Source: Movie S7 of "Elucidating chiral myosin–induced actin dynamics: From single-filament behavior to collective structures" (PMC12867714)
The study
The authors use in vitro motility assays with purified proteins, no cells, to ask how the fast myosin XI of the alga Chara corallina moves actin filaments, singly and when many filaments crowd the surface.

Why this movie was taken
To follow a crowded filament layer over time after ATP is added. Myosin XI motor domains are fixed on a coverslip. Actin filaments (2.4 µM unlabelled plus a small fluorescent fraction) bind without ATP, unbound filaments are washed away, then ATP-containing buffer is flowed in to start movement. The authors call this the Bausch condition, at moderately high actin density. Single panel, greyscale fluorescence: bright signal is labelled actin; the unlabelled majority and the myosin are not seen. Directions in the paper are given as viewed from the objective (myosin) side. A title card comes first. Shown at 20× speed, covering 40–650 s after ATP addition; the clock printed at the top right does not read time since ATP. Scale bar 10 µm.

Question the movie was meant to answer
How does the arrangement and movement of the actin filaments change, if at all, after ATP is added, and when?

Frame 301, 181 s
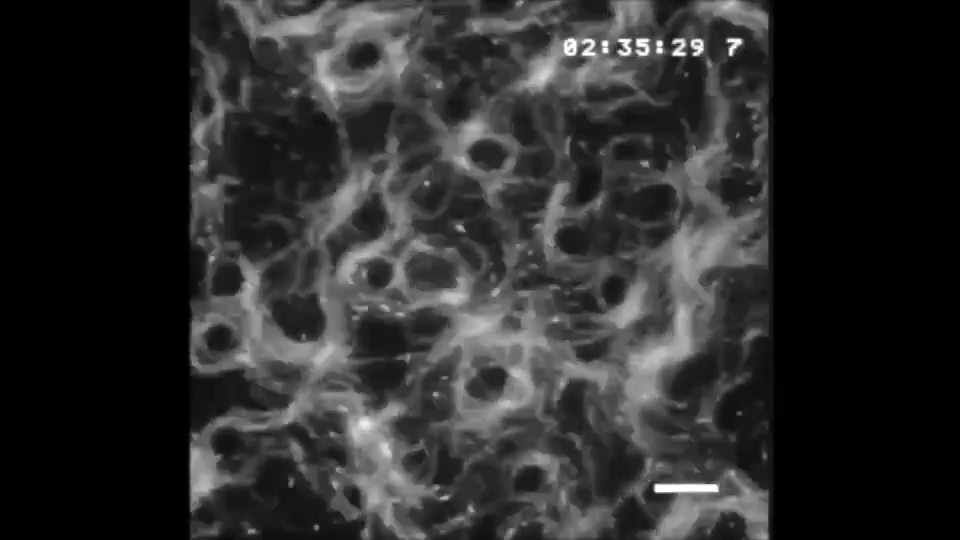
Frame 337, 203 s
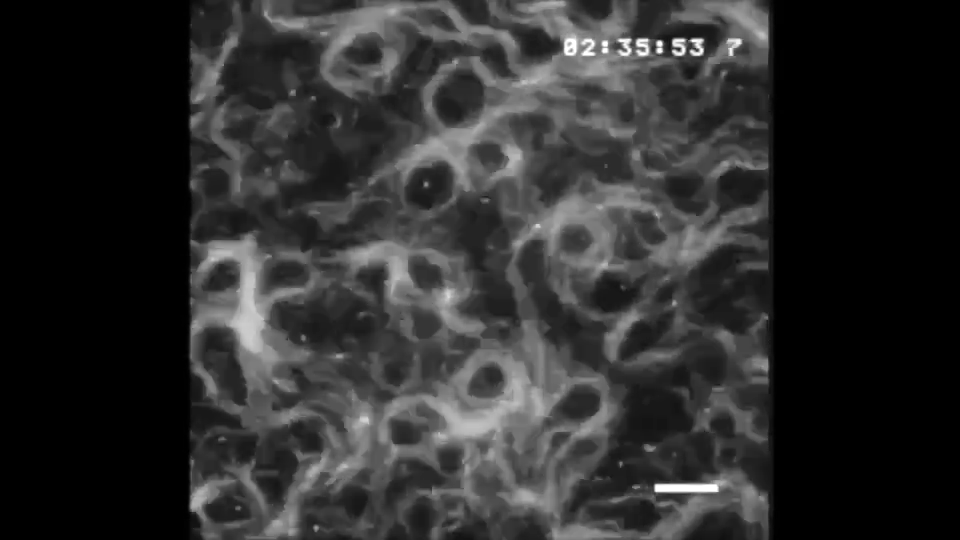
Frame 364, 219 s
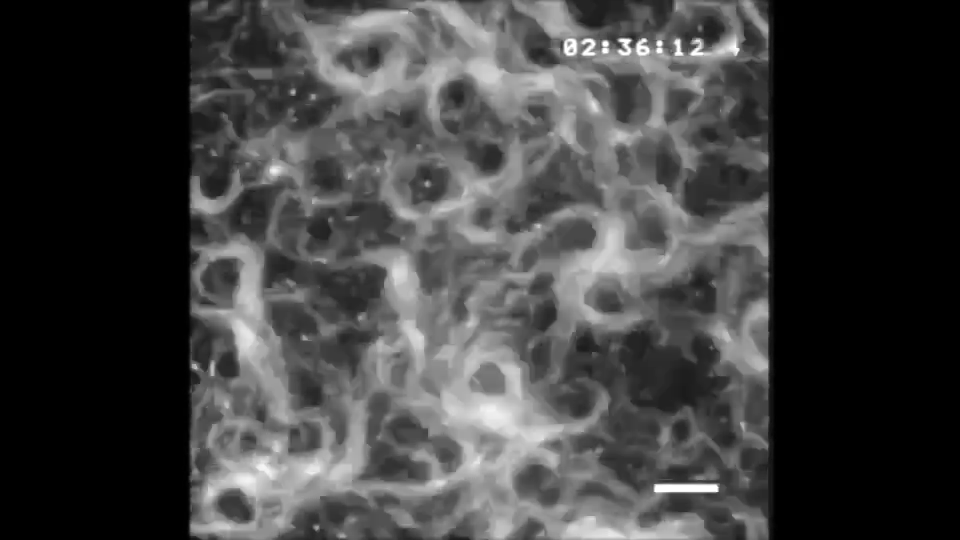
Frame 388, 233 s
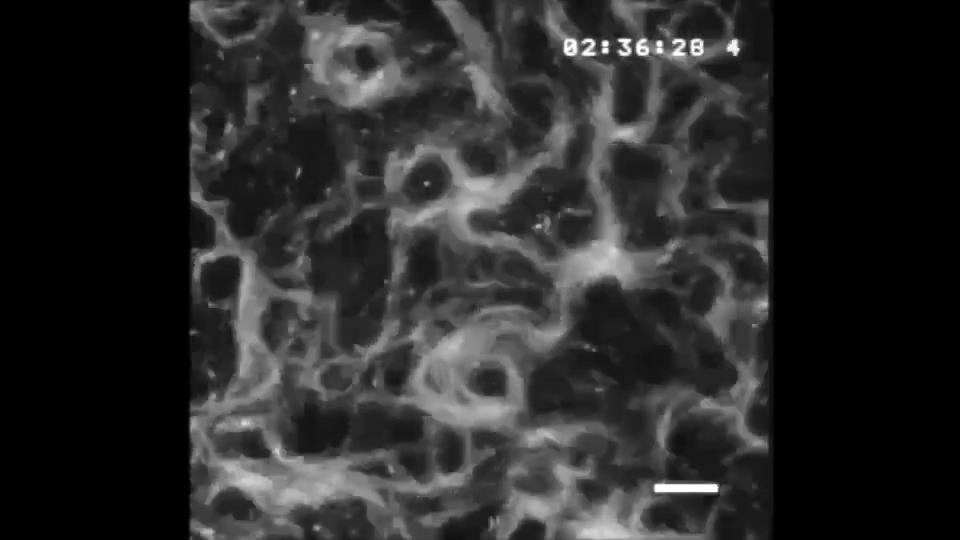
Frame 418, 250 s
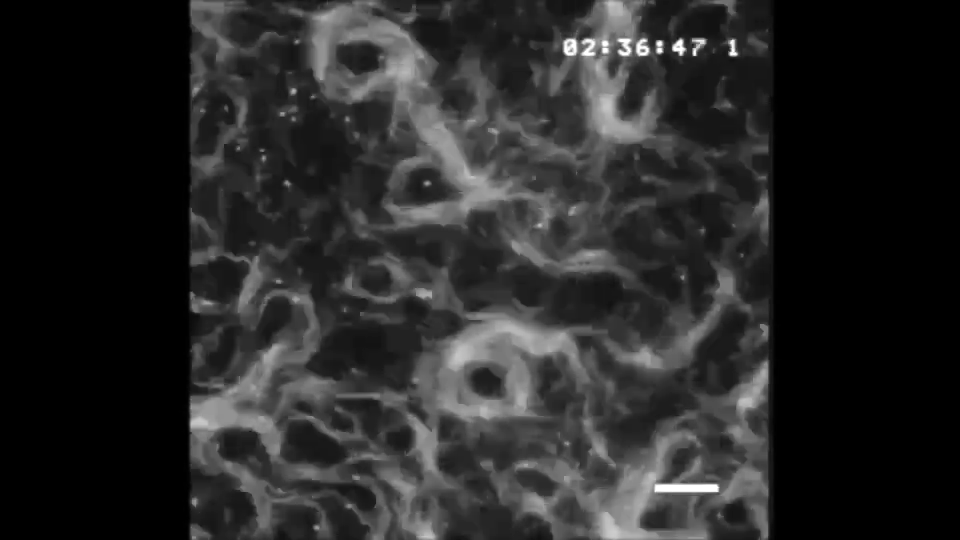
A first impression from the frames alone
A lost ring is replaced by a new ring at almost the same spot. Frames: a ring holds this site from label 179 to 301 s, unravels into streams by 314-319 s, and a closed ring is back by 344 s. The new ring lasts until it fades near 622 s. By eye on the contact sheets the two hole centres agree to about 1-2 µm, less than a ring radius. The notes followed the loss but not the return. Inference: the site may carry memory, such as a patch of unusual motor density or activity, stuck filament stubs, or a few filaments that kept circling unseen. Gliding collisions alone give no obvious reason to reuse a site. Chance and packing by neighbours are not excluded.

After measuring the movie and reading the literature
An actin ring opens, then re-closes in place
In one place in one movie, a young rotating ring of actin filaments springs open for about half a minute and closes again within 2 µm of where it was, more likely because part of the ring was still curling round the same gap than because the surface remembers the site.

What cannot be tested comes first: no fresh actin was added to this field, motors are not seen, and single filaments cannot be followed across the gap. The finding is one event at one site in one experimental movie.

In this assay motor-driven actin first streams and then curls into clockwise rings. The reader saw a ring at the upper left vanish and another appear in nearly the same place. The position holds: specks beside it do not move and the two ring centres are 1.8 µm apart, less than a ring radius. Confident rings are about 37 s apart, at about 255-295 s after ATP on the paper's time base.

'Lost' and 'new' are too strong. The ring opens into a hook, an arc stays bent over the same hole, becomes a U, and closes. Only the left sector empties while 67-82% of directions stay bright. That arc is not exceptional: 19% of random dark points in the same frames have as much.

Across the movie, lost rings whose sites were reused kept more of their arc (14 tracks, median 90%) than those not reused (34 tracks, 58%; p=0.002). Some reused cases are detector dips and several share a site, so this is supporting correlation, not proof. It favours re-closure from leftover curling actin. Fig. 3 fits this: filaments arriving with the rotation usually join a ring, those against it are usually pushed away.

A special surface is not required. The authors' simulation uses one motor spacing everywhere, and one simulated ring breaks and closes about 0.45 radius from its old centre. This is rare there: automatic tracking counts 1 of 3 lost rings at one threshold and none of 5 or 4 at others.

Is there more reuse than chance? Against other dark cells, returns are in excess at a loose threshold (12 of 48 births, 6.2 expected) but not at stricter ones (4 of 33 against 2.1; 2 of 20 against 1.1). After absences of about 66 s or more there were 0 of 34 returns against 2.3 expected, and at strict thresholds a single return against 0.1. A site round a stuck speck refilled after about 45 s. Long-lived memory is thus unsupported but not excluded, and chance closure in a crowded network remains a real rival.

The paper says some nascent rings disappear and shows both phases uncommented in Fig. 2C. FtsZ work already describes chiral rings with finite lifetimes. This is a modest, largely ordinary result.

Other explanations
1. Packing or chance, rings closing in whichever network cell is free: about 20%. For: 19% of dark cells carry as much arc; with true absence required, returns exceed other dark cells only at the loose threshold (12 of 48 births against 6.2 expected, p=0.009), not at stricter ones (4 of 33 against 2.1, p=0.16; 2 of 20 against 1.1, p=0.30). Against: uniform spacing-aware placement predicts far fewer returns (11 of 37 against 1.1), though that null is too easy.
2. Surface memory (patchy motors, stuck stubs): about 12%. For: filament curvature depends on motor density; a site round a stuck speck at (436,180) was occupied, empty about 45 s, then occupied; after long absence (about 66 s or more) the strict thresholds give 1 of 25 and 1 of 16 births against 0.1 expected (p about 0.13). Against: at the inclusive threshold 0 of 34 against 2.3; only 15 of 55, 9 of 32 or 7 of 17 lost rings were followed by reuse, and several of those are dips; stuck specks at (294,91) and (294,119) carry no ring in the frames viewed; motor coverage is near saturation.
3. Artefact of drift, splicing or compression: about 3%.

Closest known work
Nearest opened: PMC10709145 (by keyword), FtsZ filaments and simulations of curved active filaments: chiral rings with measured finite lifetimes, coexisting in time and space with travelling bands, and stable rings without overall translation. Same: rings come and go among streams. Differs: treadmilling FtsZ on membranes; in the passages read, no analysis of return to an old site. 
PMC12867714 (source, opened by keyword): same system, reports loss of some nascent rings and fixed mature ones. Left as new: one ring opening and re-closing in place, and residual arc coverage tracking with site reuse. 
PMC5979038 and PMC7749307 (abstract openings only, not opened): FtsZ rings on bilayers; coexisting patterns modelled for an actomyosin assay.

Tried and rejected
Uniform spacing-aware null: too easy to beat. First other-holes null included the birth hole; replaced in a check. Fixed-centre polar plot of the simulated ring was misled by neighbours; replaced by nearest-ring listing and frames. Low-threshold detector with about 88 hits per frame dropped. One script gave no output and one ended in a memory error after its drift output.

